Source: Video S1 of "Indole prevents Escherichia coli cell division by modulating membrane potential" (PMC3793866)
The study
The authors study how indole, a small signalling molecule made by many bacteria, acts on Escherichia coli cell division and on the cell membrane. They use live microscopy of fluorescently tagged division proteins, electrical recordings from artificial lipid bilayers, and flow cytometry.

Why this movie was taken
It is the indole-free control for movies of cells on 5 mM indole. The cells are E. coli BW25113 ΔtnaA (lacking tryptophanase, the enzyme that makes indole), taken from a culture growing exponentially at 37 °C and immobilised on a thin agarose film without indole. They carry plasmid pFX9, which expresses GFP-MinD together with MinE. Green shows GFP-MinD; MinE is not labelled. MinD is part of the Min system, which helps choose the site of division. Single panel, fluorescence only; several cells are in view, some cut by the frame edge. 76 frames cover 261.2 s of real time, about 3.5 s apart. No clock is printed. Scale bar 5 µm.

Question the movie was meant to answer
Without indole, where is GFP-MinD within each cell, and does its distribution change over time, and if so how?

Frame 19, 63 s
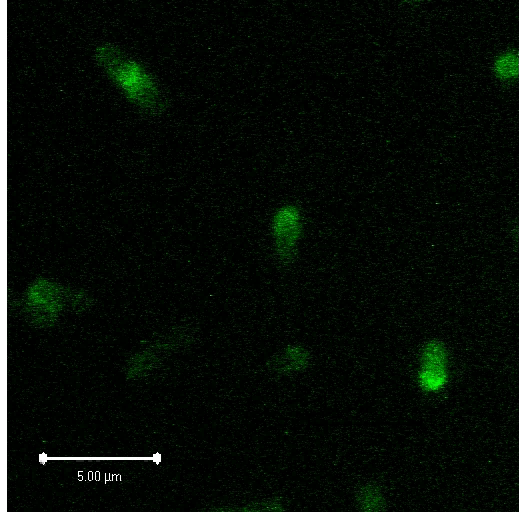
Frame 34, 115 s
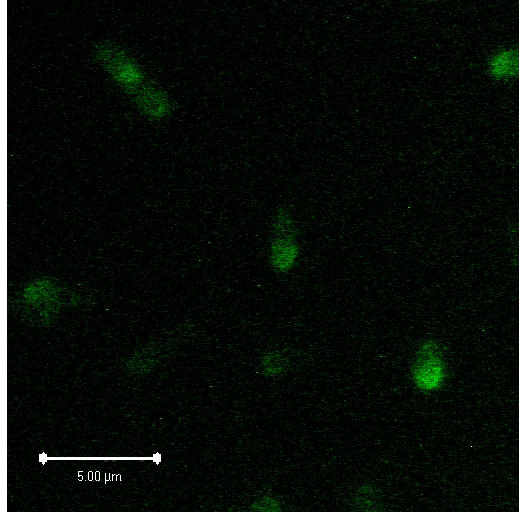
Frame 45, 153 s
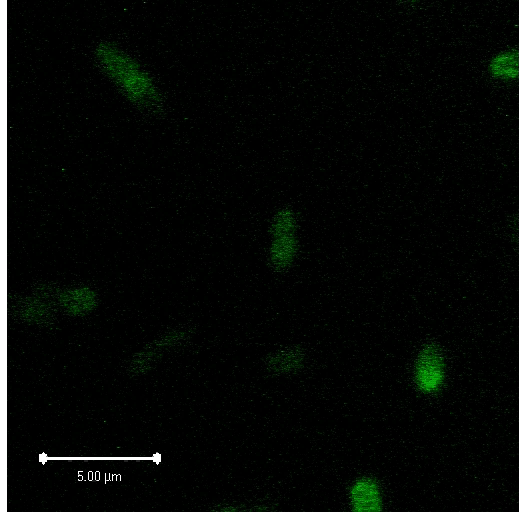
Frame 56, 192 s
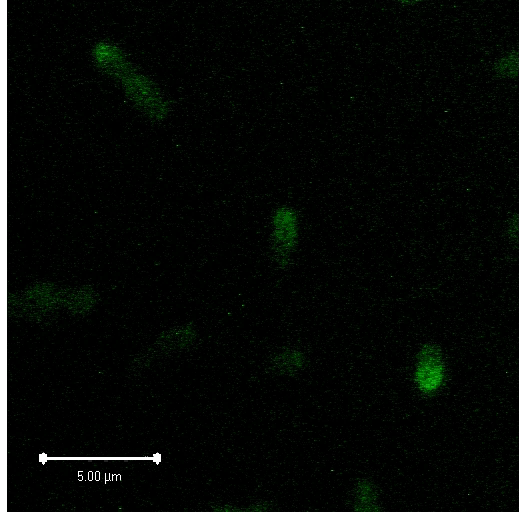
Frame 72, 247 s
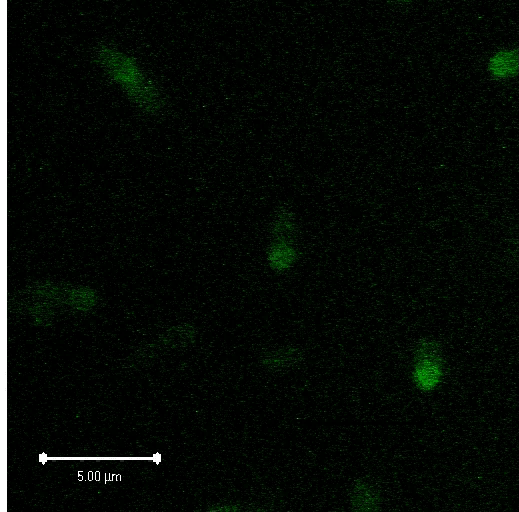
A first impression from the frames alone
The single midcell zone appears to be two inner-pole zones that take turns on either side of midcell. Seen: when the two halves are out of step, the middle patch is not always in the same place. Near 59, 104 and 216 s it lies in the half facing the central cell, while the other half still has its outer polar cap. Near 139, 185 and 230 s it lies in the trailing half, separated by a dim gap from the leading half's newly formed outer cap. The shift between the two positions is roughly 1 µm. Inference: each half has its own inner polar zone abutting midcell, as two adjacent new poles would. This is spatial evidence for two compartments, independent of the timing drift, and a simple standing-wave stripe centred on midcell would not predict it.

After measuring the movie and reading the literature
A dividing bacterium already keeps two Min clocks
In 1 of 5 whole E. coli cells scored, a long one with a narrowed middle, the glowing MinD patch at the centre is best read as two patches, one on each side, and the two halves of that cell swing at slightly different rhythms, as if they were already two separate cells.

What could not be tested comes first: there is no membrane label, no second dividing cell, and the two indole movies do not oscillate. The result is 1 of 5 whole cells scored, and septum closure is an inference.

That cell, long and narrowed at the middle, shows MinD alternating between its two outer ends and its middle. The first reader proposed that the middle patch is two patches, one each side of midcell. The pixels support this, with a smaller distance than claimed. After drift correction, the patch starts in the lower-right half and ends in the upper-left half in 11 of 11 scorable cycles, with a mean shift of 0.32 µm; 6 of 6 named frames lie on the side stated. Two fixed zones 0.44 µm apart fit far better than one fixed stripe. They fit only slightly better than one sliding patch, and an unsupervised split finds a single middle component, so position alone does not decide between two zones and a slide.

Timing does. Along the cell, the moment of peak brightness is flat through one half, jumps by about 4 s across midcell, and is flat again. The halves have periods of 22.80 and 22.44 s, a difference of 0.36±0.05 s; inner and outer zones within each half agree. The two bright single-oscillator cells have equal periods at both poles; two dim ones differ by about two standard deviations, so small differences in dim cells should not be trusted. The lower-right half's lead grows from about 2 to 6-7 s, unevenly. One wave in one cytoplasm does not have two periods.

If the halves shared MinD, each half's total should swing. In 4 of 4 single-oscillator cells it swings by 18-28% of the cell's fluorescence; here by under 4%, which blur between two sealed halves would give by itself. The best reading is two halves exchanging little or no MinD, each oscillating alone. A narrow open neck with weak coupling remains possible, since less than a quarter of a cycle of slip was seen.

The source passages report only oscillation between poles with a period near 20 s; Fig. 2 shows short cells with a polar cap. Supplementary Fig. 3 was not available.

The biology is largely expected. The nearest paper opened, PMC4446092, describes a doubled pattern around septum closure and continued patterning in both daughters. The primary papers could not be opened. What may be new is only the measured slip between halves that still look joined, in one cell.

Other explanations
1. Narrow open neck with weak coupling, lag drifting towards a fixed value: about 11%. For: less than a full slip was seen; slope in the second half (0.0125±0.0058) is no different from the first (0.0166±0.0080), so levelling off can be neither shown nor excluded. Against: periods differ and the lag is still growing overall.
2. Two already separated daughters end to end: not distinguishable here; counted within the 85%.
3. Single second-order standing wave with one midcell stripe: below 1%. Residual 7023 against 2677; cannot have two periods.
4. One patch sliding across midcell in one cytoplasm: about 3%. For: spatial fit nearly as good and NMF finds one middle component. Against: phase and period are steps.
5. Drift or scan artefact: below 1%. Drift about 0.08 µm or less at sampled frames; raster delay is about half a second at most (inference) and cannot grow; bright control cells show no period difference.

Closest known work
Nearest paper opened: PMC4446092, a model paper that summarises earlier data. Juarez 2010: constricting cells pass from midcell antinodes to a regular second-order oscillation around septum closure. Fischer-Friedrich 2010: patterning continues in both daughters. Di Ventura: constriction is sufficient to double the pattern. Same: doubled pattern at constriction, near-constant share of MinD per half. Differs: in the passages read the mode is symmetric or not completely symmetric; unequal periods and a growing lag between joined halves are not described. That measured slip is all that is left as possibly new.
PMC2916429 (Juarez and Margolin 2010): could not be opened and may already contain it.
PMC3049412, PMC3049411 (guesses for Di Ventura and Sourjik 2011): not open.
PMC11613459 (opened): oscillation over growth and in daughters; cites Juarez and Di Ventura; no two-zone midcell analysis in passages read.
PMC5645087, PMC3856364, PMC10369030, PMC12263437, PMC2749335 (opened): nothing on this in the passages searched.

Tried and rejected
NMF does not split the middle into two components even at k=5, so the case rests on phase and period profiles. First drift script failed on a library argument, rerun. Periodicity of A's share first looked like protein exchange; cut scan and blur simulation show blur is enough. The 2lnL gain of 43.5 for separate periods ignores serial correlation and is replaced by the block bootstrap and the control cells. Indole movies give no test.

